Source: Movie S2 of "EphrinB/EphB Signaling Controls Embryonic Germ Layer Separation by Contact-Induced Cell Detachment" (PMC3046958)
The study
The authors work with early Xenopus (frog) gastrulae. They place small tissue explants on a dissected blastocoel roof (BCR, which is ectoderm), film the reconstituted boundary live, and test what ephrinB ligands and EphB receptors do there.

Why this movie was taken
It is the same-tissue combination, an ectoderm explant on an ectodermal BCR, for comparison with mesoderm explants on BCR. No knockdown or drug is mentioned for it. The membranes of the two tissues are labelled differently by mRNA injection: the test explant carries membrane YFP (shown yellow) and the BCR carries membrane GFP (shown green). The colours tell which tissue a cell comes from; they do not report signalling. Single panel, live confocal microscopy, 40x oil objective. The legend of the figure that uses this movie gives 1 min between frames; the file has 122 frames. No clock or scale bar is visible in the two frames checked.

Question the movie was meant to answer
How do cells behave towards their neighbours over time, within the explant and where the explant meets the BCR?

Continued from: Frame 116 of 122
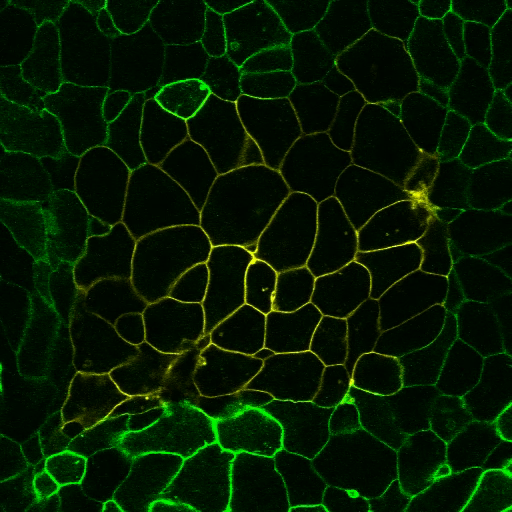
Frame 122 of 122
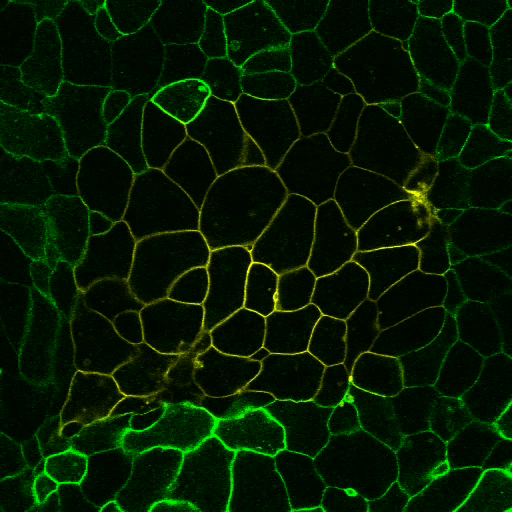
The explant ends the movie still adherent and still fluctuating. Below the large central cell, the contact that had shrunk almost to a point lengthens again into a short edge, with a small pocket at its upper end, and the same cells remain neighbours. That near-exchange has relaxed, as expected if junctional tension can fluctuate without passing the point of swapping partners. Beside the lower-right rounded cell, by contrast, the new contact is longer still, so the exchange there holds.

At the upper end of the shrinking dark cell, a small membrane-YFP ring appears within two minutes and then blurs among ruffled membranes. It is probably a bleb or fold, and it shows that I called consolidation there too early. Lower down, a dark slit remains.

The small ring at the lower-left margin and the triangular BCR wedge at the left flank persist. Explant and BCR stay closely apposed around most of the boundary. Over about two hours their contacts deform and persist, without repeated detachment or complete mixing by whole cells; BCR cells have only wedged between marginal explant cells. Exchange happens within the explant, so slow mixing across the boundary is not evidence of repulsion.

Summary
Cell adhesion, probably cadherin-based, holds these ectoderm cells together while cortical tension reshapes their contacts. Times count from the first image (frame 3). Explant and BCR were already apposed then, and both tissues shifted for about ten minutes, probably settling. At 0–3 min a margin cell probably divided, and a BCR tip entered between the two rounded cells by 4 min. From about 10 min the explant spread at both flanks, faster on the left, with its BCR neighbours; spreading stalled by about 72 min. At 25–29 min a lower-left cell furrowed and divided without tearing the sheet. Explant cells also rearranged. Two neighbour exchanges were completed, at about 13–17 min near the lower centre and at about 95–109 min beside the lower-right rounded cell. Another contact shrank and then recovered. One explant cell grew from a junction to full size below the right-hand presumed daughter, and others emerged left of centre and at the upper right. A large round lower-left cell and a small left-flank cell shrank away.

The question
The movie answers this largely. Within the explant, cells stayed closed on one another while dividing, exchanging neighbours (frames 16–22, 98–112) and entering or leaving the plane. Where explant met BCR, the two membranes stayed together along the stretches followed through time, without repeated attachment and detachment; one small dark pocket at the left flank, open from about 35 to 95 min, closed again. BCR tips wedged between marginal explant cells and persisted (frames 8, 60, 116, 122), so the interface interlocked. Complete mixing by whole cells was not clear. In the companion mesoderm movie the explant margin stays rounder, with wrinkled membrane at the boundary; with dissociated cells of these tissues, ectoderm–mesoderm contacts cycle through attachment and detachment, whereas same-tissue contacts are stable [PMC4172438]. One optical plane hides contacts above and below.

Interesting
1. Cells enter and leave the sheet. The cell below the right-hand presumed daughter grows about ninefold from frame 16 to 122, and the bright BCR cell at the upper border about sevenfold from frame 3, while the round lower-left cell falls to about a third by frame 101. In Xenopus deep-ectoderm explants such appearances and disappearances mark radial intercalation [PMC4865533]. Confidence is moderate to high for the explant cells, because their neighbours do not change together as tilt would require; z-stacks with nuclear labels would decide.

2. Division may open the boundary. BCR tips enter between the presumed daughters within minutes and remain there through frame 122. Confidence is low from one event; test by counting entries beside labelled mitoses and after blocking division.

3. Some contacts exchange and one recovers. The lower-right contact nearly closes around frame 49, reopens, then swaps by frame 105; the one below the central cell shrinks and relengthens. Fluctuating junctional myosin may be opposed by adhesion. Confidence is high for the exchanges and low for the mechanism. Film myosin and C-cadherin in 3D, cut contacts by laser to compare recoil, and mildly inhibit ROCK.

